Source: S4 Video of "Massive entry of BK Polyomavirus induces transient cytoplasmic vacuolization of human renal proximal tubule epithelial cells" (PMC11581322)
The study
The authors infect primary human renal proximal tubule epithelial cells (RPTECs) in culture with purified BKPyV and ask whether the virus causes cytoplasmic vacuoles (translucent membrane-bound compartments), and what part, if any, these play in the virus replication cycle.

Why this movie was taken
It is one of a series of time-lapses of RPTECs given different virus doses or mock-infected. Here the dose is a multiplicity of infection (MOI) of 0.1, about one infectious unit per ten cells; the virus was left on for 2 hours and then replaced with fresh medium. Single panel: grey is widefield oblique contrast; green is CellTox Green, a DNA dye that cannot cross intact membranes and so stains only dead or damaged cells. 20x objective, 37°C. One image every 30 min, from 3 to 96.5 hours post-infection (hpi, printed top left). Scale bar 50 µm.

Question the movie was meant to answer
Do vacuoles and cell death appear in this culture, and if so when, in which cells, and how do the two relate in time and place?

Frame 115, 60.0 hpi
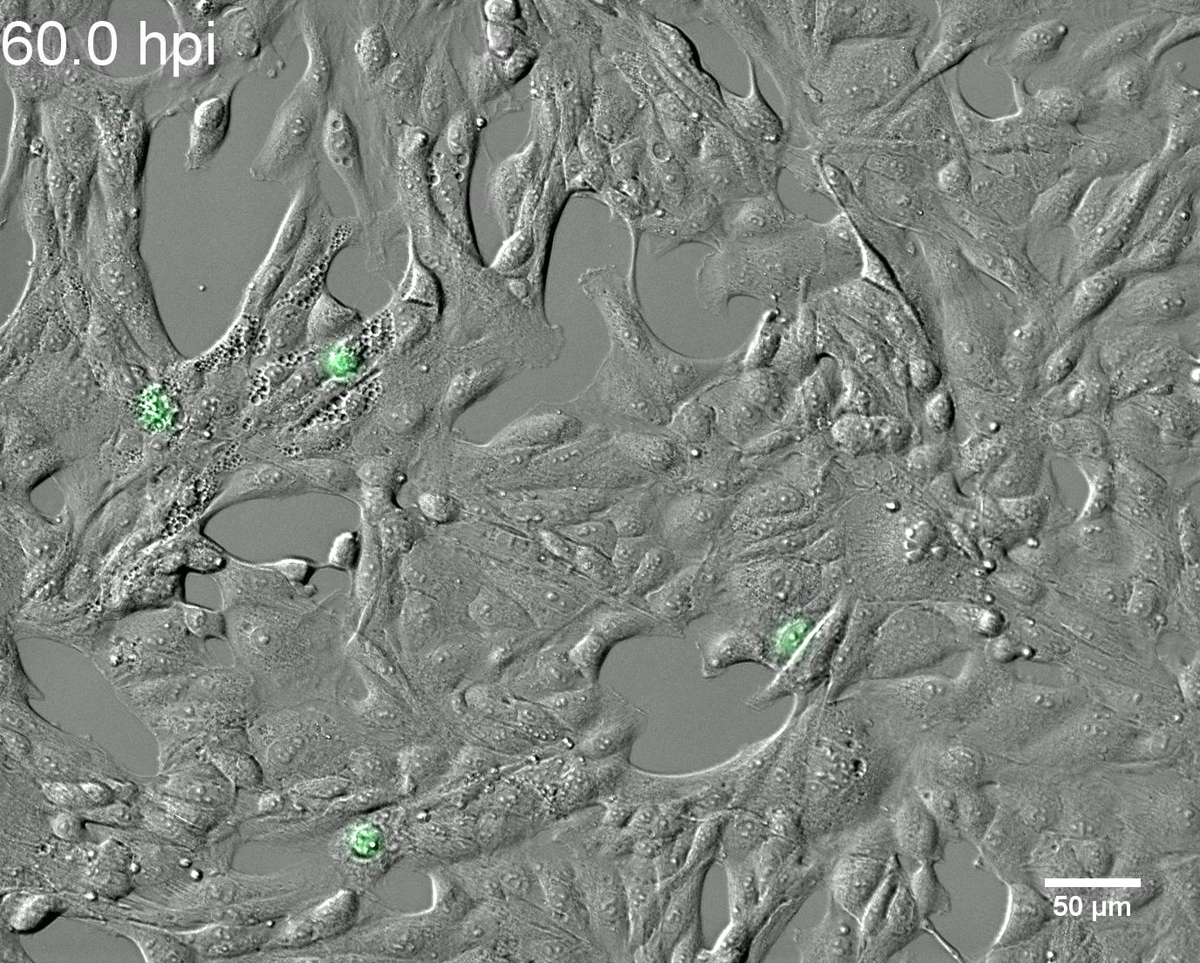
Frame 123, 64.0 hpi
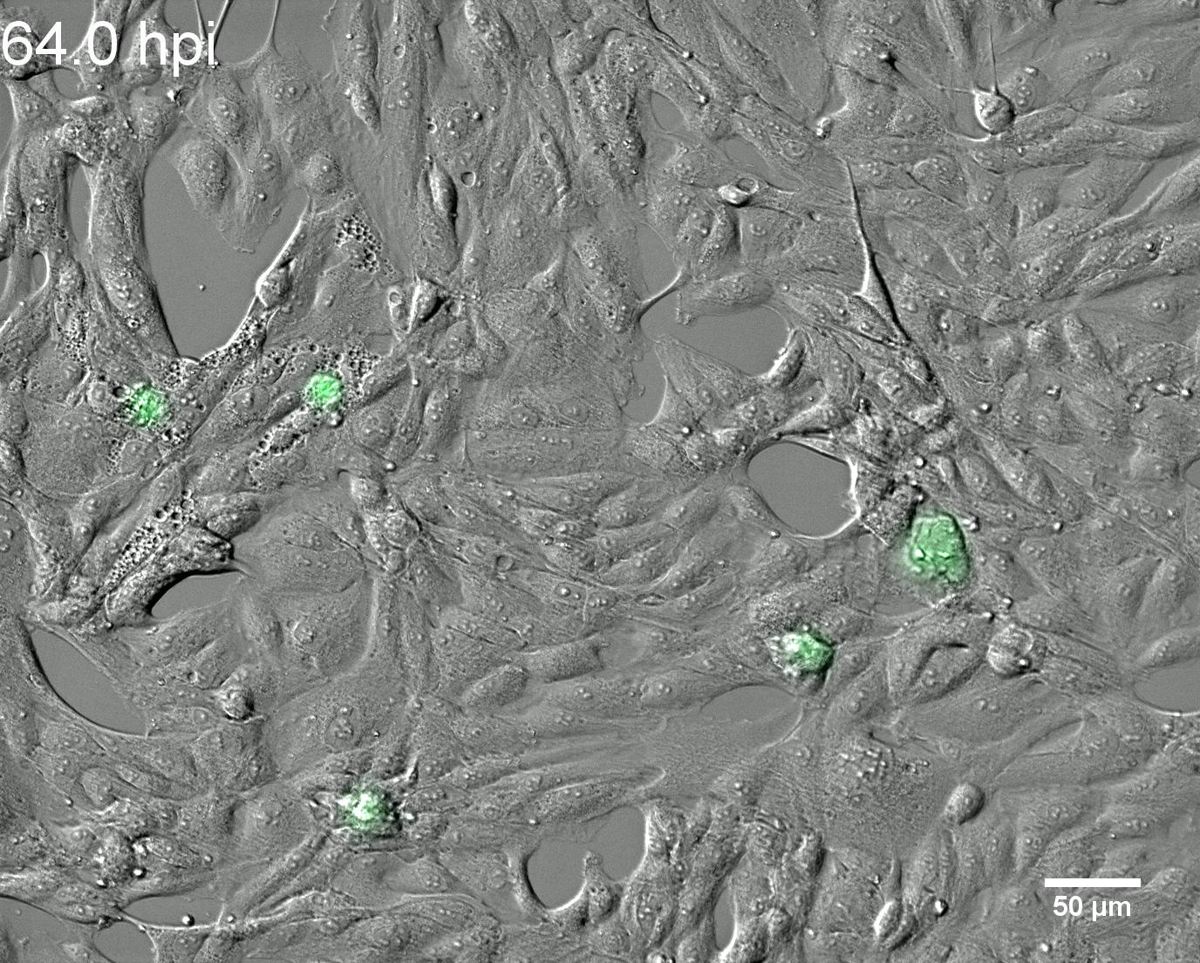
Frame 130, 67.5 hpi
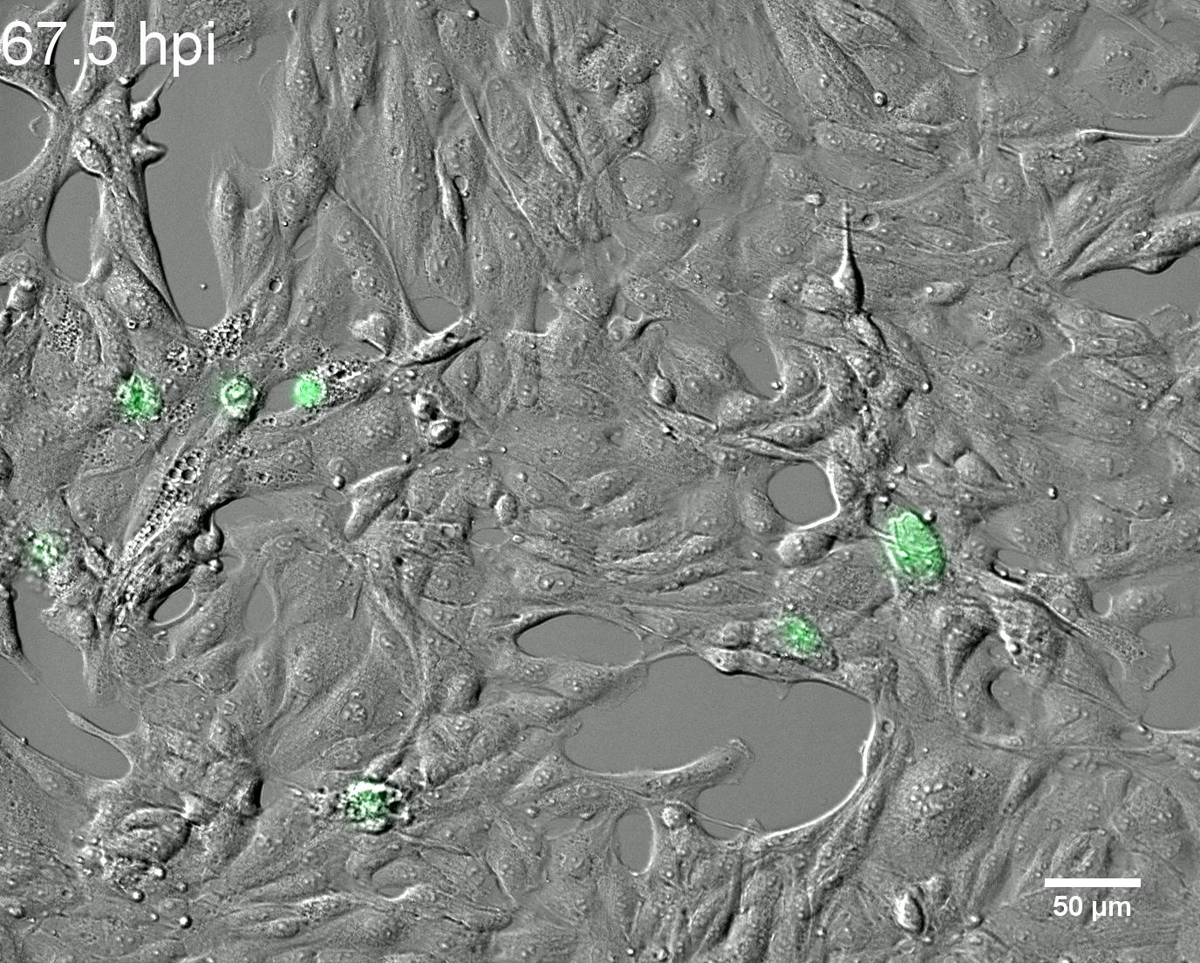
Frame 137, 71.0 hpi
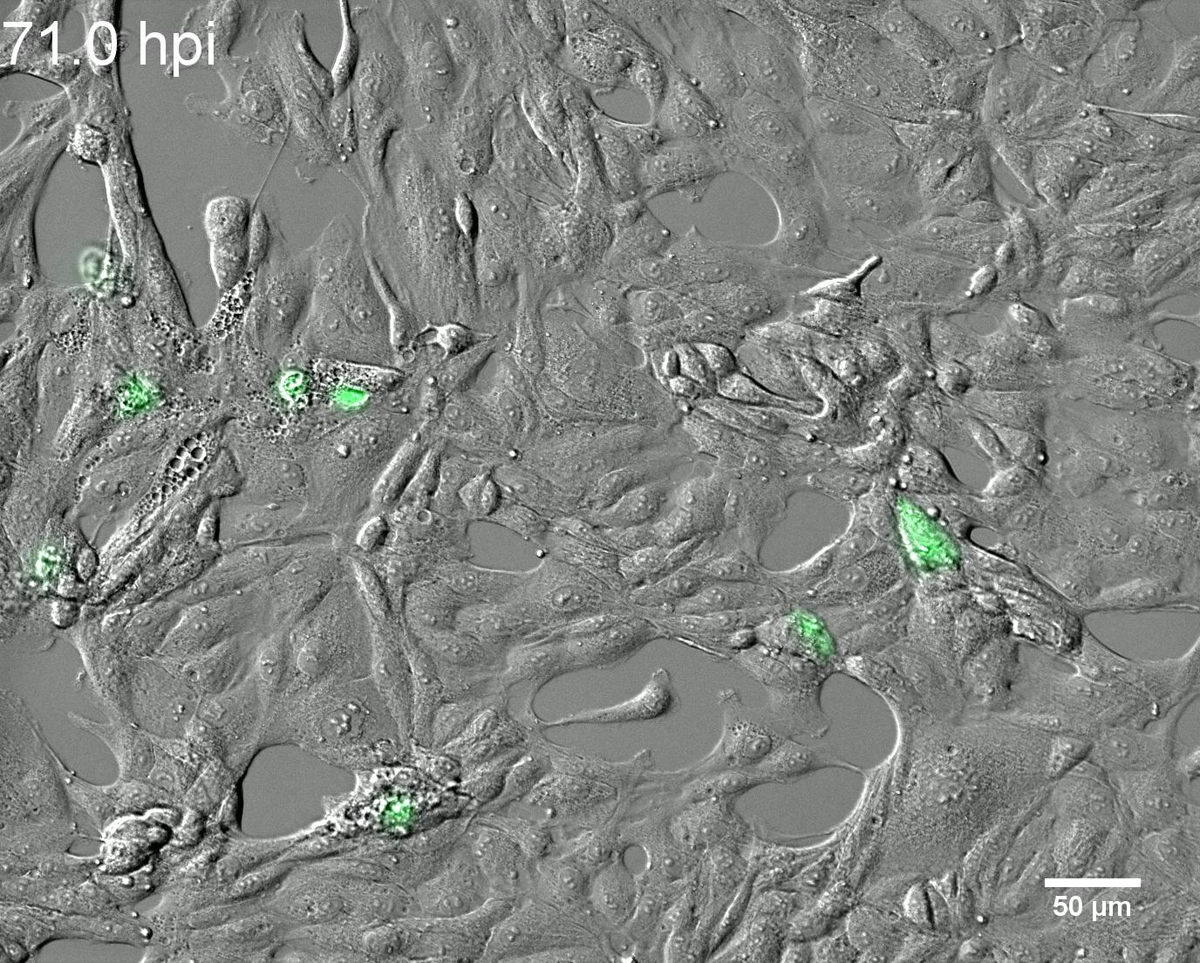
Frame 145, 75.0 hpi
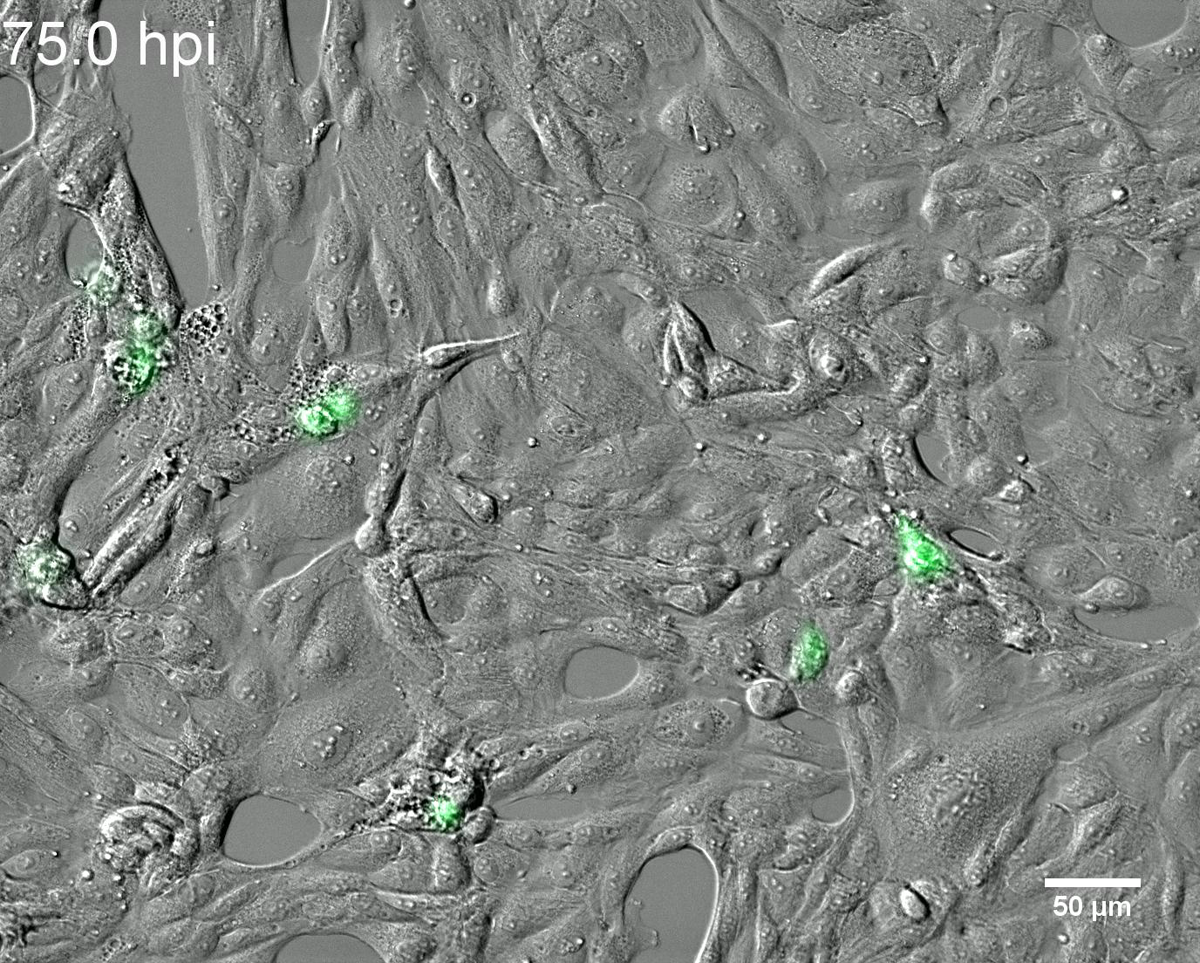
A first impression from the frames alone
The interval from vacuolation to later death resembles one viral cycle, so vacuoles may timestamp second-round exposure. Seen: first late deaths come about 46-48 h after the inoculum was removed (49.5-51 hpi). The giant that probably vacuolated at 54-57 hpi survives without vacuoles and collapses into a blebbing mass at 96-96.5 hpi, about 40 h later. CellTox bodies on the left also surge at 95-96.5 hpi, roughly 40-44 h after the first vacuolated halo. Inference: the vacuolated cells may have received a heavy dose at 52-57 hpi, recovered, replicated virus for a full cycle and then died together. Vacuolation would then be a visible mark of the moment of superinfection. This rests on one giant cell and one focus.

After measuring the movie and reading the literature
Vacuoles not shown to time later cell death
One giant infected kidney cell filled with vacuoles, cleared them and collapsed about 42 hours later, but this is a single cell seen collapsing in the last frame, and deaths elsewhere rise gradually, so the movie does not show that vacuoles mark the start of a fixed countdown to death.

The tests that would decide this, a lag distribution from many tracked cells and a block applied after vacuolation, could not be run. One cell was followed from vacuoles to collapse; none of the 41 late CellTox tracks was traced back to 52-57 hpi.

When an infected kidney cell bursts, neighbours that take up a large dose of virus swell with vacuoles. The first reader proposed that this swelling dates the second infection, with death one cycle later.

The central cell is real. By eye, the giant is one cell from about 48 hpi to the end. Vacuoles cluster in its retracting end at 54 hpi, peak by 57 hpi and are gone by 61-62.5 hpi. It contracts from 92.5 hpi and is a blebbing mass in the last frame only, 42.5 h after the cluster. It has no CellTox signal although a dead cell nearby does, so death is not shown. Its vacuoles also precede the nearest detected dead cells, at 59.5 and 61.5 hpi, so a heavy dose is uncertain.

At the left focus, vacuoles arise at 52-57 hpi. Of 27 later tracks, 15 start at 66-90 hpi and 12 at 90.5-96.5 hpi. That is a gradual rise that steepens, not deaths together; the last bin is inflated by at least one repeat detection. Early deaths, including a cell in the halo at 67 hpi and a second giant at 61.5 hpi, may be first-round cells, so they do not refute the idea.

Late deaths lie most closely with vacuole-like texture at the same moment (z 3.9), with no peak at 40-42 h. Against my reading, the map has a 2.3 at 35 h and stays mildly positive to 44 h, and at MOI 10 late death correlates weakly with vacuoles at 58.5 hpi. At MOI 0.1 many late deaths may indeed be second-round.

Deaths begin near 40 hpi at MOI 200 and MOI 10, although the text describes vacuoles before death only at MOI 200. This fits vacuoles reporting dose while the viral cycle sets the timing, which is inference. Mock shows few deaths. The antibody movie ends at 82 hpi.

The paper already reports vacuoles as a transient mark of recent massive uptake, and that some vacuolated cells die. Particles alone give vacuoles yet an intact layer at 96 hpi, so vacuoles need not lead to death. What is left is one giant's interval, cause untested. I judge the timestamp idea undecided, and its synchronous form unlikely.

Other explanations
Percentages overlap; they answer different questions.
1. Reader's idea: vacuolation starts a second-round cycle and cells die together one cycle later. For: giant's 42.5 h lag; deaths at MOI 200 and 10 start near 40 hpi; vacuolated cells at 72 hpi 57% LTag+, 29% Vp1+; late steepening. Against: 15 of 27 left tracks earlier, no 40-42 h map peak, n = 1 tracked cell. A loose, noisy version 25%; synchronous version 8%.
2. The giant was infected from the inoculum and its vacuoles are unrelated to its end. For: its vacuoles at 54 hpi precede the nearest detected CellTox cells (59.5 hpi at x790,y628; 61.5 hpi at x913,y535). Against: an unseen, out-of-field or diffusing virus source cannot be excluded. 25%.
3. The giant's vacuoles come from edge retraction. For: the cluster sits at the edge that has just pulled back. Against: granules precede it by 1-3 frames; no such vacuoles noticed in low-zoom mock frames, though no matched retracting giant was sought. 25%.
4. The giant's collapse is detachment or non-lytic blebbing, not lytic viral death. For: no CellTox, one frame only; a blebbing non-green mass of unclear origin persists in MOI 200, f36-66. Against: infected well, gradual contraction over 4 h. 30%.
5. The late surge is only a counting artefact. The last bin is inflated, but object number and area rise as well. 5%.

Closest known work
Nearest, opened: PMC11581322 (source). Same: vacuoles as a transient sign of recent massive uptake near lysed cells, and some vacuolated cells dying. Left as new: one giant's 42.5 h interval, n = 1, cause untested.
PMC10491296 (opened, passages): polarized RPTECs; release from 48-58 hpi, CellTox time-lapse, vacuoles and rounding from 72 hpi. Gives cycle length; no single-cell link from vacuoles to later death in the passages read.
PMC4807364 (not opened, search text): SV40 VP1 binding to GM1 triggers vacuoles.
PMC7650553 (not opened, search text): SV40 vacuolation, death and release through Ras-MAPK.

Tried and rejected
Claim that the last upper-left deaths were in never-vacuolated cells: dropped. Four bodies turn green there at 95-96 hpi by eye with little vacuolation just before, but round vacuoles are visible nearby at f164-178 and none was traced to 52-57 hpi.
Texture maps against late deaths at lags 0-46 h: crude (also scores cell edges, cells move), 17 events, uncorrected z; no 40-42 h peak, but a 2.3 at 35 h.
MOI 10 tile test: CellTox area gain jumps to 12,820 px/h at 92-96 hpi from 4,394; the gain correlates with vacuole score at f168 (0.54) and f160 (0.40) more than at 58.5 hpi (0.29), and with existing green about equally at those times (0.51, 0.43).
CellTox in the collapsing giant: none, positive control cell read 144-166.
Antibody movie: ends at 82 hpi, cannot test the surge.

